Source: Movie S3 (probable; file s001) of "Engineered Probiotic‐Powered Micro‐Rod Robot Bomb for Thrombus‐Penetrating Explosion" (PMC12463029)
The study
The authors attach drug-carrying carbon nanotubes and platelet-membrane vesicles to Escherichia coli Nissle 1917 (EcN), a rod-shaped, flagellated probiotic, and test it as a carrier for treating blood clots.

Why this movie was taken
It belongs to the set describing how the bacteria move. If it is Movie S3, it shows bacteria stained with PI, a red nucleic-acid dye that marks dead cells; whether they are plain or surface-modified EcN is not stated. If it is Movie S1, the dye is SYTO9, the live-bacteria stain, shown in red. Motility was imaged by laser confocal microscopy with a 100x objective. Single panel, 120 frames, 64 by 64 pixels; no clock, scale bar or label is visible in the two frames seen, and the frame interval is not given.

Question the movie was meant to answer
Do these bacteria move, and if so, what kind of motion and what cell shape do they show?

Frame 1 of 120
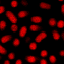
The system is a crowded population of Escherichia coli Nissle 1917, a rod-shaped gut bacterium whose envelope the study uses as an anchor for drug-carrying nanotubes and platelet-membrane vesicles. In living E. coli, ion flow through the inner membrane turns the flagellar motors. The filaments bundle to push the cell in runs, and motor reversal breaks the bundle into tumbles. A cell with a leaky membrane loses that ion gradient, so it should only jiggle and rotate by Brownian motion. The same leak admits propidium iodide, which binds DNA and RNA. If this is the PI movie, these cells are probably dead and the movie tests passive motion; if the dye is SYTO9, staining says little about death, and swimming is possible.

At this moment the cells are separate, intact-looking short rods, stained through their whole interior, so envelopes still hold their nucleic acids. The round profiles are probably rods standing nearly on end, and those fading at one pole probably tilt out of the optical section, so the population lies at many angles rather than flat on the glass. One long cell narrows slightly at its middle, perhaps an unfinished division or two touching cells. Flagella are unstained, and one frame cannot show motion.

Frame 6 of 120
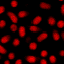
The bacteria stay in place and rock, with no sign of swimming. No cell travels a body length; a few rods swing about a nearly fixed position, while neighbours, including several round, end-on profiles, hardly move. The long rod and another farther into the crowd swing back and forth between frames, whereas the rod above the centre turns mostly one way, by roughly 45°. This fits thermal buffeting of cells probably held at one point on the glass, with the still ones held more firmly. A motor turning a cell tethered by its flagellum should give sustained rotation, which is not seen, but six frames cannot exclude weak motor activity.

Reversing swings beside unchanged neighbours suggest a time series rather than a z-scan, weakening the Movie S1 match; they do not prove death. The earlier hint of division also weakens: the mid-cell kink disappears and the long rod's bend varies, probably because rigid cells turned during line scanning.

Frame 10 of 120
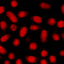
Some bacteria now turn further while staying in place, so the motion is still rotation without swimming. The rod just beyond the centre of the crowd swings about 55° in one direction, step by step. Both of its poles move, each by roughly a third to a half of the cell's length, so it is not pivoting on a fixed end; any hold on it must be slack. A neighbouring rod turns about 70° in the opposite sense, so a shared flow or stage movement cannot explain both. Other cells tip: one at the edge shows more of its length, while another foreshortens. Many end-on profiles remain still, probably because they are held more tightly.

Random thermal kicks can produce a few same-direction steps, and the long rod still wobbles back and forth, so Brownian rocking remains the simpler reading. These one-way turns do weaken my earlier argument against motor-driven rotation. A flagellar motor on a tethered cell should carry it through full circles, and neither rod has completed one. Swings do not reveal viability.

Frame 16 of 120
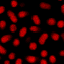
The bacteria are still rocking without swimming, and their turning now includes clear pauses and reversals, as expected from thermal kicks on rods held loosely near a surface. Two rods beyond the centre of the crowd each turn by roughly 40°. One steepens over successive frames with a brief step back. The longer one stays almost aligned, tips abruptly within one frame, swings partly back, then tilts again. Neither turns steadily, so a flagellar motor spinning a tethered cell remains the less likely explanation, though the unknown frame interval leaves room for fast or intermittent rotation.

The longer rod also shifts by about a quarter of its length, with both poles moving, so a fixed pivot at one pole does not fit this cell over this interval; its attachment is probably slack. Most end-on neighbours stay put, arguing against bulk flow. The long rod's waist reappears abruptly in the last frame after looking smooth, which fits movement during line scanning better than progressing division.

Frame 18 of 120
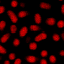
The bacteria keep rocking in place, and the uneven movement of the two ends shows where one cell is probably held. The longer rod beyond the centre turns about 30° over two successive steps; one pole sweeps through nearly half a cell length, while the pole nearer its tipping neighbour moves much less. That fits a hold near the quieter end, probably loose enough to allow the sliding seen earlier.

A rod at the crowd's edge turns about 15° in the opposite sense, one cell tips more upright and another shows more of its length, while several end-on cells stay put. Independent movements in and out of the plane fit thermal buffeting better than flow. Freely suspended rods this size typically rotate tens of degrees within a second, so no motor is required, though without a frame interval it cannot be excluded.

The long rod's waist is gone by the next frame, further weakening division.

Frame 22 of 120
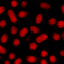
The bacteria keep rocking without swimming, and reversals in several cells again favour thermal kicks over steady motor rotation. The central rod swings one way by about 15°, then back past its starting angle. The long rod likewise reverses, while the rod above the centre holds one lean, flips by roughly 30° in a single step, then wobbles around the new angle. The rod near the crowd's edge instead turns about 30° mostly one way, its lower pole almost still, as expected if that end is held.

Cells also move through the optical section: two partly tilted cells become rounder, probably tipping toward end-on. The dim cell beside an end-on neighbour brightens, fades, then brightens again. New dye uptake should not readily reverse, so it is probably bobbing into focus, loosely held or unattached. Several end-on cells remain fixed, again arguing against flow. None of this distinguishes dead cells from living cells with idle flagella.

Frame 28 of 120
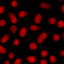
The bacteria now move most clearly through the depth of the sample, still without swimming. The dim cell beside the end-on neighbour fades over two or three frames and does not return, probably drifting out of the optical section, since bleaching should have dimmed its unchanged neighbour too. Lysis or slow swimming away cannot be excluded. The long rod's far pole dims abruptly while the other pole stays bright and nearly in place, as expected if it tips about a hold near the brighter end.

The rod near the crowd's edge swings roughly 50° about its quiet lower pole, then turns about halfway back. The longer rod beyond the centre flattens slightly, then steepens by about 25°. These reversals again favour thermal rocking over steady motor rotation.

The cell below the long rod regains a darker core, so it has probably tilted. Its small lower tab sits where one line of the image is doubled, so it is no evidence for budding.

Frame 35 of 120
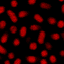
Loose bacteria are now entering the optical section while held neighbours keep rocking. A cell at the crowd's margin brightens from a trace, with a brief dip; it appears about one cell width from where the dim cell faded, so it may be the same cell returning. Another emerges dimly beside the longer rod and turns as it arrives. Reversible brightening suggests drift through depth rather than fresh dye uptake, and so some exchange with unattached cells. Passive diffusion suffices, though slow swimming remains possible.

The long rod's dimmed pole recovers, flickers and returns, supporting tipping about a hold. A rounded cell lengthens and shows a faint pole, direct support for round profiles being tilted rods. The rod above the centre flips about 50° in one step, turns further, then wobbles; the longer rod zigzags, then steepens by about 30° over the last two steps. Such irregular turning still favours thermal kicks over a steady motor.

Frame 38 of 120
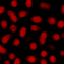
The bacteria keep reorienting without swimming, and a rod's turning can be one-way over a few frames while its neighbours reverse. The rod above the centre turns about 40° in increasing steps, and its broader, shorter outline suggests it is also tipping through depth. The rod near the crowd's edge swings roughly 30° in one step, pauses, then turns about halfway back. The longer rod leans and recovers while sliding slightly, again fitting slack attachment. This mixture still favours thermal buffeting, although a motor could briefly drive the one-way turn.

The dim newcomer beside the longer rod nearly vanishes, returns, then weakens again while drifting about half a cell width away. That suggests a loose cell bobbing at the edge of focus, not stable attachment or changing dye uptake. End-on neighbours stay put, arguing against bulk flow.

Stripes across several cells lie on doubled image lines, so they are not cell structures.

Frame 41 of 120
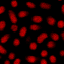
The bacteria keep rocking without swimming, and a loose cell now comes fully into the optical section. The dim newcomer beside the longer rod stays faint for three frames, then brightens sharply in one step, about half a cell width from where it began. Dye uptake could also brighten a cell, but its earlier flickering favours drift or tipping through depth.

The longer rod leans about 40° over two steps, then stops or slightly reverses. A rod at the crowd's far margin turns about 60° in the opposite sense, mostly in its first two steps, while its whole body shifts, so any hold on it must be slack. The rod above the centre tilts and swings back within two frames, and several end-on cells stay still. Such mixed, stop-and-go turning again favours thermal kicks, though brief motor activity cannot be excluded.

The longer rod's new bend appears in one frame as it turns, so scan distortion is likelier than flexing of its stiff wall.

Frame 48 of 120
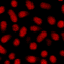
The bacteria keep rocking and tipping without swimming, and the loose cell beside the longer rod now falls back out of focus. It shrinks to a small round profile, broadens again, then fades sharply in the last step, having moved only about half a cell width. New dye uptake would not reverse this way, so its earlier brightening was probably drift or tipping through depth; it never settled on the surface.

A rod at the crowd's far margin tips toward end-on within one or two frames, briefly lengthens toward upright, rounds and dims, then reappears lengthened along an axis about 25° steeper than at the start. The long rod's outer pole vanishes and returns while its other end stays bright, again fitting a hold there. The rod above the centre tilts, flattens, then swings back by roughly 30°.

Such reversals beside still end-on cells favour thermal kicks, without revealing viability. The longer rod's bend is gone one frame later, supporting scan distortion over flexing.

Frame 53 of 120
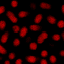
The bacteria keep turning in place without swimming, and a second cell now sinks out of the optical section. The rod at the far margin, which had just reappeared lengthened, rounds up, dims, partly recovers, then fades to a trace. Unchanged neighbours argue against bleaching, so it probably tipped and drifted through depth, though lysis is possible. The loose cell beside the longer rod stays almost invisible, fitting a departure from focus.

The rod above the centre turns about 80° one way through upright, roughly half of it in the first step. Uneven steps fit thermal kicks on a loosely held cell, but with no reversal here, brief motor activity remains possible. The longer rod instead flattens and swings back. The rod near the crowd's edge steepens by about 30° around its quiet lower pole, mostly in one step, supporting a hold there.

End-on cells remain fixed, again excluding shared flow. Neither these turns nor the fading reveals whether the cells are alive.

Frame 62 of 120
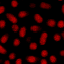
The bacteria keep rocking and tipping without swimming, and one cell now supplies the reversal missing from my last note. The rod above the centre swings back through upright by about 65°, spread over several steps, undoing most of its earlier one-way turn. A flagellar motor can switch direction, but an uneven there-and-back swing with no full circle fits thermal kicks on a slackly held cell better.

The far-margin cell that had faded to a trace returns compact and bright, then dims again. That makes lysis, which I left open, unlikely; the cell was probably bobbing through the optical section. A rod nearby rounds up and shifts about half a cell width, so it is tipping toward end-on and is loosely held at most.

The longer rod steepens, flattens, then steepens again, its bend coming and going, while the rod near the crowd's edge flattens and partly recovers. Several end-on neighbours stay put, so shared flow remains unlikely. Viability is still unresolved.

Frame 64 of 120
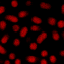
The bacteria keep rocking and tipping without swimming, and one formerly end-on cell now shows part of its hidden length. This rounded cell, beyond the longer rod, lengthens slightly and then reveals a dim second pole while its bright end stays nearly in place. A rod tipping toward the focal plane explains this better than growth, which could not act in two frames, although a neighbour drifting in or scan distortion could add to the dim part.

The longer rod leans about 30° in one step and then almost stops, with one pole much quieter, fitting a hold near that end. The long rod and the rod above the centre turn by 20–30° in the opposite sense over both steps, so flow cannot explain all three. The longer rod's sharp bend largely straightens by the next frame, again suggesting scan distortion.

A dim cell at the far margin shifts by over half a cell width, mostly in the last step. It is probably loose and diffusing, but slow swimming cannot be excluded.

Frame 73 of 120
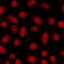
The bacteria keep rocking and tipping without swimming, with two wide reversing swings adding to the case for thermal kicks on partly held cells. The longer rod first flattens by about 30°, then turns back by roughly 65° over a few frames, its far pole sweeping round while the pole near its neighbour moves much less. The long rod steepens by about 40°, then mostly returns, its bright end nearly still as its outer pole dims, consistent with a hold near that end. Neither completes a circle, though a motor that switches direction cannot be excluded.

At the far margin, the dim cell almost vanishes, then a bright profile appears there and lengthens into a rod. It is probably the same loose cell drifting back into focus and tipping flatter, though a new arrival is possible.

The rounded neighbour shortens, then shows its extra length again for one frame around frame 71 before rounding up. Reversible lengthening by about a third fits a rod tipping about a partial hold, not growth.

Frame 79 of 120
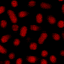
The bacteria keep rocking and tipping without swimming. Three rods end up turned the same way round, but at different moments, so a shared flow is still unlikely. The rod above the centre steepens, swings partly back, then passes on to upright. The long rod steepens by about 30°, mostly in one step. The longer rod tilts slightly against them, hovers near upright, then leans about 30° in the final step. Many end-on cells barely move. Such stop-and-go turning fits thermal kicks, though brief motor activity cannot be excluded.

The long rod's outer pole brightens as it sweeps round its quieter inner end, so the cell has probably levelled into the optical section about a hold there. The longer rod likewise sweeps its far pole while the other barely shifts.

A bright rod at the far margin swings upright, tilts back, then shortens and dims, probably tipping through focus. The rounded neighbour stays compact, so it is probably near end-on again.

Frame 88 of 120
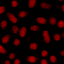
The bacteria keep rocking and tipping without swimming, and the rod above the centre makes another wide turn, about 105° in total. It leans, swings slightly back, leans again and pauses, then sweeps through horizontal at the end, ending slightly displaced. The final sweep could be brief motor activity, but the early reversal, the pause and the lack of a full circle still favour thermal kicks on a slackly held cell. The longer rod meanwhile swings back and forth, then turns about 55° the opposite way, so flow cannot drive both.

The long rod gives the clearest evidence yet of a hold. Its outer pole dims until only a compact profile, about half its usual length, remains at the inner end, then the rod extends again from there, so it probably tipped steeply about that end and levelled back.

The far-margin rod rounds up, lengthens, dims and brightens again, as expected of a loose cell bobbing through focus. The longer rod's squared-off bright pole lies on the doubled image line, so its shape says little about the cell.

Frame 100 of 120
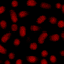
The bacteria keep rocking and tipping without swimming, and the rod near the crowd's edge makes a wide there-and-back swing: it first flattens by about 30° in one step, then steepens by roughly 60° to near upright about its quiet lower pole, then returns. The longer rod wavers around upright, its lower pole dimming and recovering as if tipping through focus, then leans over by about 30° in the last two frames while its upper pole moves less. Over the same two frames the rod above the centre turns by about as much in the opposite sense, so flow cannot explain both. Such reversals and sudden steps still favour thermal kicks on loosely held cells, though brief motor activity remains possible.

The rounded neighbour stays compact, then its bright body lengthens and tapers toward the longer rod, along a different axis from before, as expected of a rod tipping flatter while loosely held.

At the far margin, a trace vanishes, then returns as a compact, bright profile, probably a loose cell drifting into focus. Viability remains unresolved.

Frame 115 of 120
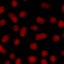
The bacteria mostly keep rocking and tipping in place, but a loose cell now makes the largest displacement yet. The rod at the far margin turns from lying flat to upright, dims and recovers on the way, then fades toward the edge of view after shifting about three-quarters of a body length. Its path steps back and forth rather than running straight, so diffusion of an unattached cell fits better than swimming, though slow swimming cannot be excluded. The compact cell farther along that margin fades within a few frames, probably by drifting out of focus again.

The rod above the centre turns about 110° through horizontal, most of it within three frames, then swings back by roughly 45°. This return makes a steadily spinning motor less likely for its wide turns. The longer rod steepens slightly before flattening by about 55°, nearly half of that in one step. The rounded neighbour becomes compact, lengthens along a steeper axis, then rounds again, supporting a rod tipping reversibly. Many end-on cells stay fixed, so the displacement is not shared flow.

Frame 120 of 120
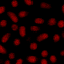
The bacteria keep rocking without swimming to the end, and reversals still favour thermal kicks over steady motor rotation. The rod near the crowd's edge flattens by roughly 25° over three steps, then steepens past its starting angle around its quiet lower pole, mostly in the last step, as expected of a cell held there. The rod above the centre alternates between leaning and nearly flat. The longer rod steepens, flattens, then steepens again as its lower pole dims, so it is probably tipping through focus. The rounded neighbour swings upright, showing a faint lower pole only briefly.

One cell, barely a trace at the edge of view, moves in by nearly a cell width over the last three steps. Drift or tipping of a loose cell would suffice; slow swimming cannot be excluded.

Overall, these are rigid rods, many probably surface-held, moving passively. That fits dead, PI-stained cells, but living cells with idle flagella could look the same.

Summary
These are E. coli Nissle 1917 cells, stiff-walled rods that would swim by ion-driven flagellar motors if energised. Here they mostly rock and tip near fixed positions while several rounded, probably end-on neighbours shift by only a few percent of a cell width. From frames 1–22, rods swing, pause and reverse independently, fitting thermal kicks on partly held cells rather than flow. The long rod dims at its outer pole around frame 28, recovers by frame 35, and shortens to about half its length and re-extends between frames 79 and 88, probably tipping about a hold near its inner end. Loose cells drift through the optical section: one brightens near the longer rod by frame 41 and fades by frame 48, and a far-margin cell fades by frame 53, returns at frame 55 and dims again by frame 62. A far-margin cell, probably the same one, shifts about three-quarters of a body length between frames 100 and 115, stepping back and forth. Staining of fixed cells falls smoothly, by roughly a quarter at mid-movie and by 40–50% at the end, as bleaching would predict. The frame interval is unknown, so rates per second cannot be given.

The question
The movie answers the question partly. The bacteria move, but I saw no directed swimming: they rock, tip and occasionally drift. The freest rods turn by about 12–17° per frame (root mean square), with successive turns almost unrelated in direction. The long rod, the longer rod and the rod near the crowd's edge stay within sectors of about 55–105° throughout; a cell spun steadily by a tethered motor should visit all angles, even if sampled slowly. Only the rod above the centre turns further, ending about half a turn from its start after many reversals. Passive Brownian motion is therefore the simplest reading, although brief motor activity or slow swimming of loose cells cannot be excluded. The cells are short rods with rounded ends; frames 64, 71 and 79–88 support rounded profiles being tilted rods. In a companion movie, what is probably one bacterium wanders several of its own lengths, but scale and timing are not given, so speeds cannot be compared. Another companion file is a rotating three-dimensional stack in a different dye colour, a better candidate for the z-scan (S1), so this movie fits the PI movie (S3) better. That does not prove the dye, death or surface modification: on glass-grown biofilms, PI stained about 96% of E. coli although about 68% were metabolically active, because it also bound nucleic acid outside cells [PMC6482146].

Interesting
1. Still and rocking cells lie side by side. Attachment probably differs between cells, through adhesins, envelope charge or, if present, the carrier coating. In other bacteria, adhering cells show confined Brownian motion set by several reversibly binding tethers, and weaker tethers allow larger excursions [PMC5491521]. I am confident of the difference here, not its cause. Compare angular fluctuations in plain, coated and adhesin-deficient cells, on sticky and passivated glass.

2. Some rods seem held near one end: the inner pole of the long rod and the lower pole of the rod near the crowd's edge move only about 40–50% as far per frame as the opposite poles. This could mean polar adhesion or a stalled flagellar tether. I am moderately sure of the hold, unsure of the mechanism. Label flagella and adhesins, image fast in 3D, and compare flagella-less or paralysed-motor mutants and uncoupler-treated cells.

3. One flat, nearly motionless rod stays dimmer than most from frame 1 to 120. It may hold less dye-accessible nucleic acid, perhaps from leakage or partial permeability, or may simply lie off focus. My confidence in a biological cause is low. Z-stacks with SYTO9, PI and a membrane dye would separate these.

